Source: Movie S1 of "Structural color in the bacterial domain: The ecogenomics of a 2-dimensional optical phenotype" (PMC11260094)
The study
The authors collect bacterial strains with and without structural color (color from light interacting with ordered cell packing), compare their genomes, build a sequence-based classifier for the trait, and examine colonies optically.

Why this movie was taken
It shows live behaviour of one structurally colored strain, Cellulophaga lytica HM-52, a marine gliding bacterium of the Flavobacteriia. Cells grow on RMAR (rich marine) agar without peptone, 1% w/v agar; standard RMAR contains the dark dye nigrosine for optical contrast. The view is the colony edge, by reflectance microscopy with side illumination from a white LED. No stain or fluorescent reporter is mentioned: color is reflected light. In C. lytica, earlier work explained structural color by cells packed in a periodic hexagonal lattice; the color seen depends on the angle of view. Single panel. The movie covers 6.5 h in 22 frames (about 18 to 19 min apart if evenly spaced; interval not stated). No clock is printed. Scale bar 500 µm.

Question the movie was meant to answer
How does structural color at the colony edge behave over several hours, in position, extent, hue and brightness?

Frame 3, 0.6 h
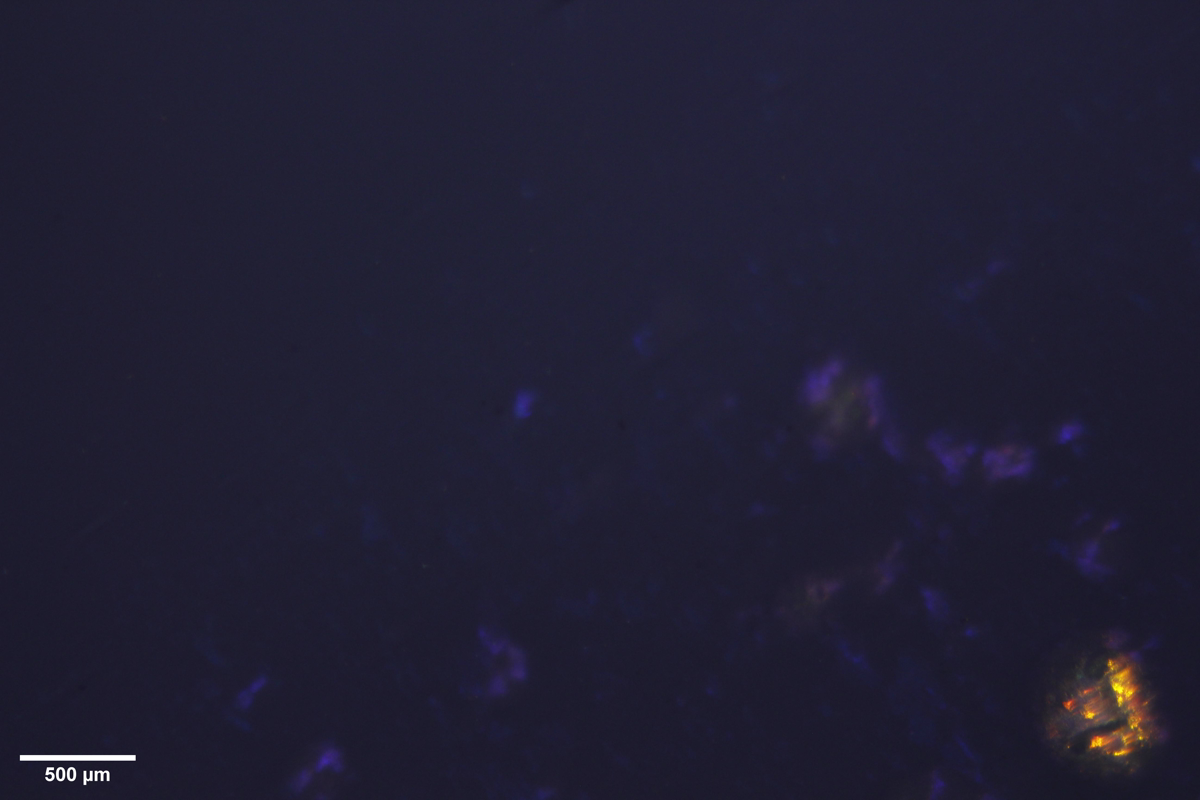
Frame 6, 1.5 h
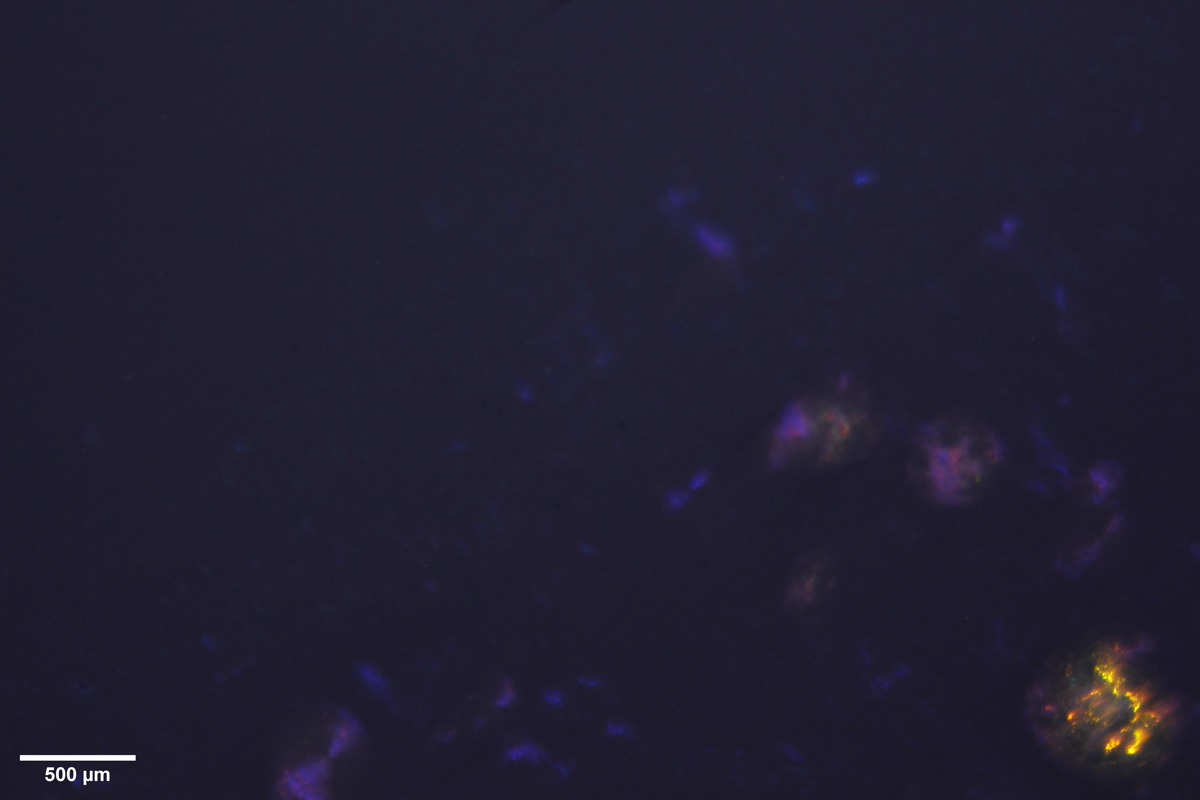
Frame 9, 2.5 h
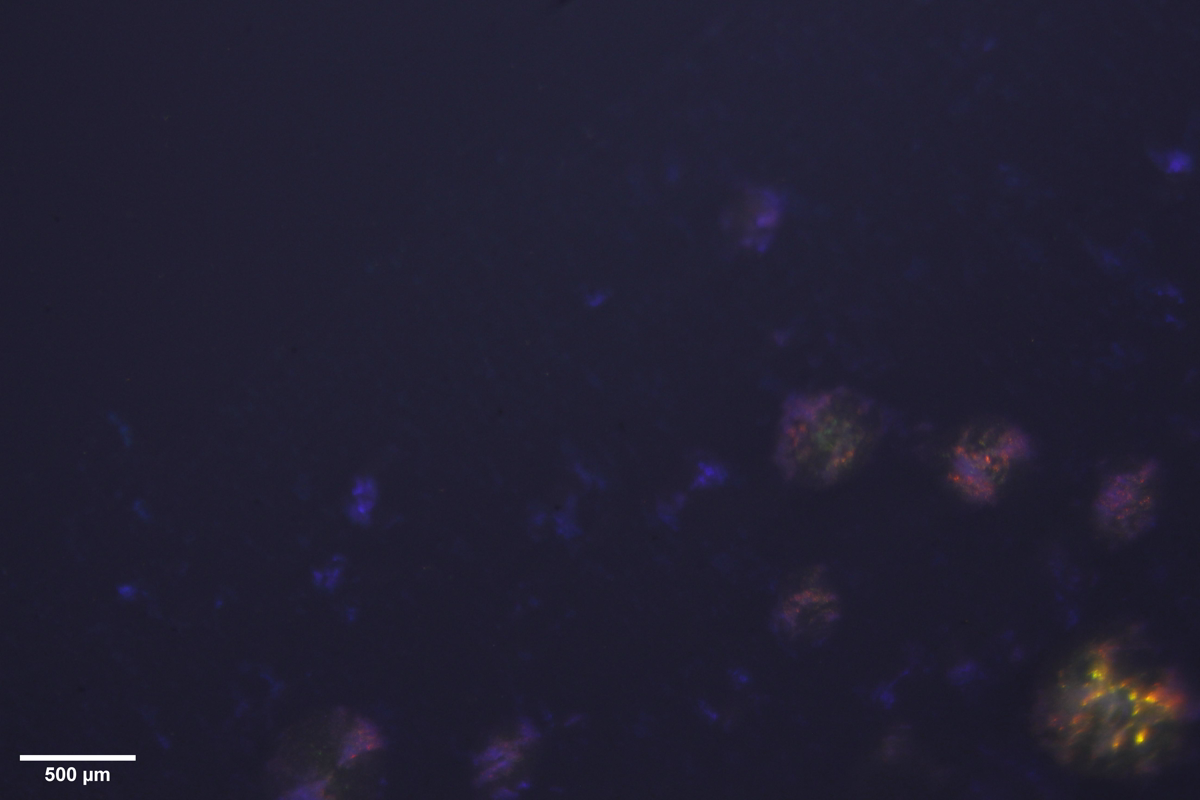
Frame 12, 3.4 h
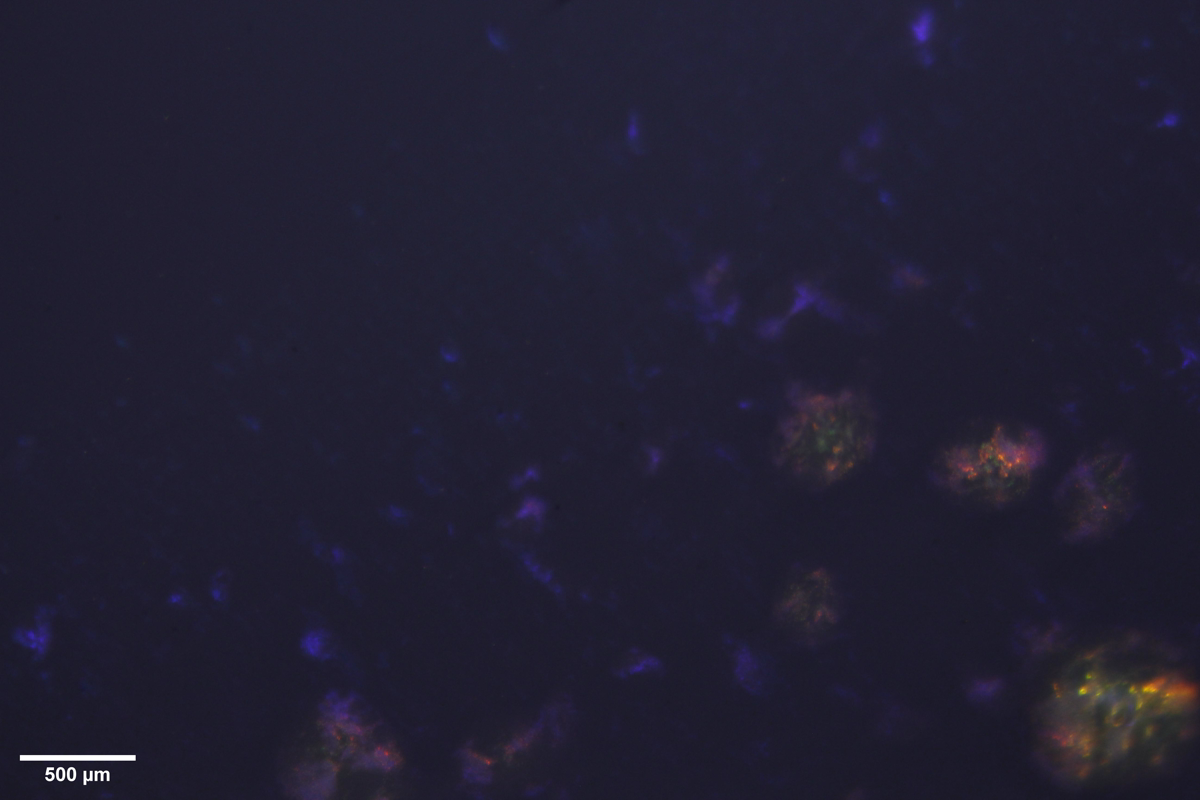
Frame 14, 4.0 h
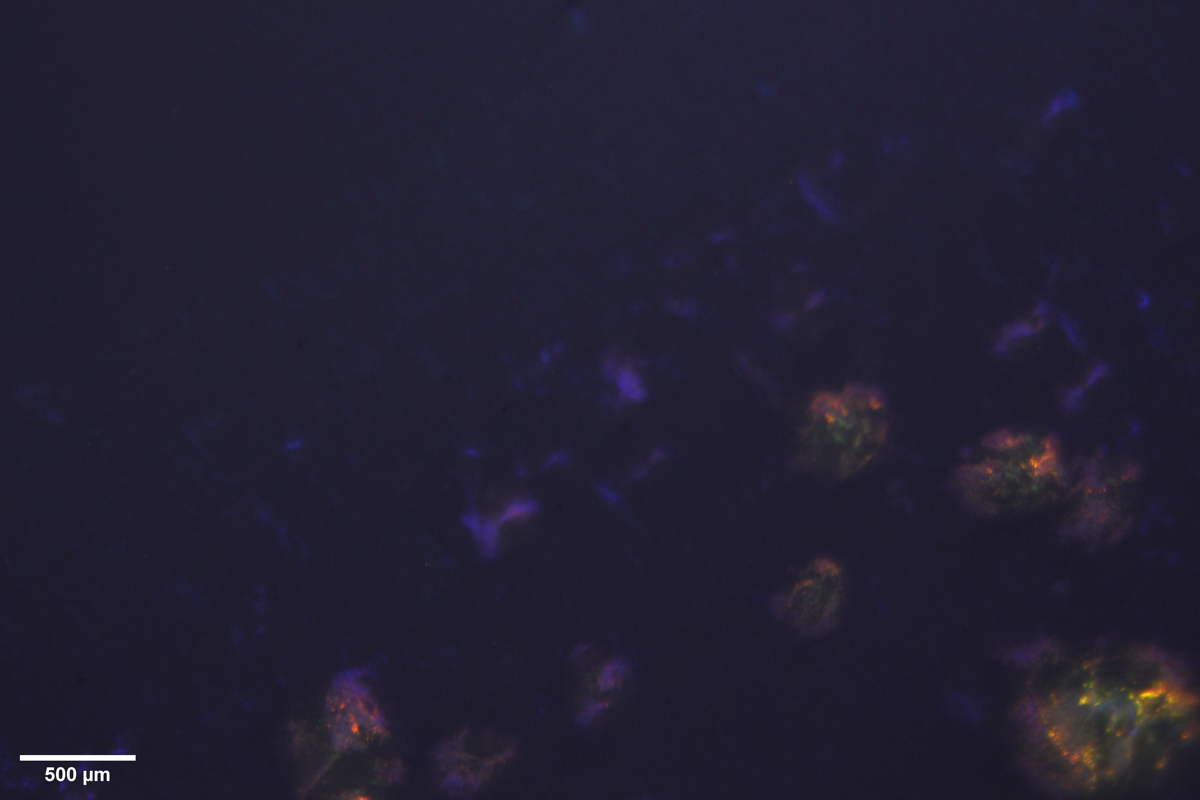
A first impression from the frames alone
Visible order spreads as scattered flickering foci, and lasting rounded patches nucleate behind them instead of a continuous coloured band. Frames: short-wavelength foci reach farther into the dark field over time and turn over between frames. A minority behind them thicken into rounded patches that last for hours. Inference: a thin gliding layer may flicker in and out of alignment, and a cluster may persist only once it is large or thick enough, like nucleation with a critical size. Size alone does not decide, because some clusters 200 to 300 µm across dispersed. Colony-edge colour is usually pictured as a continuous zone, so this two-lifetime, nucleation-like edge deserves a second look.

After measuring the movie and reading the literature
Small colored spots fleeting, larger mounds often last
At the moving edge of one gliding bacterial colony, small blue reflective spots are replaced between pictures about 19 minutes apart, while 9 of 12 clusters that reached about 300 micrometres across stayed to the end of the film or merged with another, and 3 of 12 were gone by the next picture.

Cellulophaga lytica cells glide over agar and reflect colour where they pack in order. The first reader saw flickering foci at the colony edge with lasting round patches behind, and proposed nucleation with a critical size. What decides the mechanism could not be tested: there is no thickness, transmitted light, second lamp direction, fast filming, mutant or second movie. The one test available for a sharp critical size came out against it.

Of 12 clusters that reached 300 µm away from the borders, 6 lasted to the end of the film, 3 merged with another, and 3 were gone by the next frame. Of 44 reaching 200 µm, 31 were lost. Persistence rises gradually from 150 to 400 µm; survivors of 200-300 µm do not grow on average, and warm colour separates fates as well as size does. The much higher frame-to-frame rate above 300 µm, 82 of 85, counts a few long-lived patches many times.

The observation itself is sound. Small blue foci overlap later colour about as little as the same shapes placed elsewhere along the front; below 200 µm no trace remains after about an hour. The size trend holds at three thresholds, in both halves and when displacement is allowed. Dust is steady, so drift does not explain it.

The dark field is not empty. With all foci masked, faint change between frames still rises behind a limit that moves outward, at roughly 220-280 µm/h. A thin gliding sheet would explain this, but the sheet is inferred. Patches also do not grow in place like crystals: foci come together, turn purple, then red and yellow, and patches drift and merge.

The best explanation is pile-up of gliding rafts into thicker mounds. Thickness is untested. At about 19 minutes per frame a small raft that glided away cannot be told from one that lost order, and one patch with a bright band on a nearly fixed axis suggests that cell orientation also decides what is lit.

The nearest known result is an earlier C. lytica edge film in which a glitter centre formed, probably by layers stacking, and kept its colour while moving (PMC3531331). F. johnsoniae microcolonies also move and merge (PMC8481357). The source paper describes this movie only as active formation and rearrangement of colour; Appendices 02-06 add nothing found on it. What remains new is a count of cluster survival by size, in one film of one colony edge.

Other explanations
(1) Nucleation with a sharp critical size. For: the share of clusters that both link and grow rises 0.15, 0.19, 0.32, 0.35, 0.60, 0.65 across size bins. Against: gradual from 150 to 400 µm; 3 of 12 clusters were lost after reaching 300 µm; surviving clusters of 200-300 µm do not grow on average (median ratio 1.0, 0.97); size and hue separate fates equally and weakly at 200-330 µm (AUC 0.66, 0.67; 63 kept, 23 lost). About 12%.
(2) Traffic: small rafts glide away rather than lose order. Leaving a 96 µm search radius in 18.6 min needs only about 0.09 µm/s (inference). The interval is too long to test it here. About 60% as a contributor, compatible with the best explanation.
(3) Orientation: ordered cells turn in and out of the lamp's reflecting angle. For: one patch keeps a two-lobed band at 31-58 deg in ten frames; elsewhere the same mean axis, about 50 deg, but weak (R 0.36). Needs a second lamp direction; untested. About 50% as a contributor.
(4) Artefact of focus, exposure, drift, threshold or object area: area-matched nulls, displacement search, three thresholds and steady dust argue against it. About 5%.

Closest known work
PMC3531331 (opened) is nearest: same species, colony edge, time-lapse for 50-60 min; a glitter centre forms by probable layer superposition and keeps colour while moving. Left as new here: loss and survival counted by size over 6.5 h, with merging and reddening. PMC4730217 (opened): coloured speckles are sub-communities of aligned motile cells, varied in size; static images. PMC8481357 (opened): F. johnsoniae microcolonies move, merge, grow and disperse; under oil, no structural colour. PMC11754464 (opened): new layers arise stochastically in thin M. xanthus colonies; different organism, no colour. PMC12376047 (opened): pointillistic C. lytica edge and gliding basal layers. PMC10425352 (opened): colour mosaics, red transient at the periphery. Passages were read around search words, not every page.

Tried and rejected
First draft's "nearly all above 300 µm persist" (82/85) was a count of object-frames; by separate cluster it is 9 of 12 and was narrowed. Sharp threshold: came out against. Hue as the better predictor: no, equal to size. Image-texture registration for drift: unreliable because patches move; dust used. Streak axis in the faint sheet: coherence 0.05-0.08 against 0.03-0.05 ahead of it, only 0.195 at frame 22; no alignment claim. Small foci lean to about -35 deg but frames are not independent. Searches for nucleation of structural colour and vortices in gliding Flavobacteria gave nothing closer.

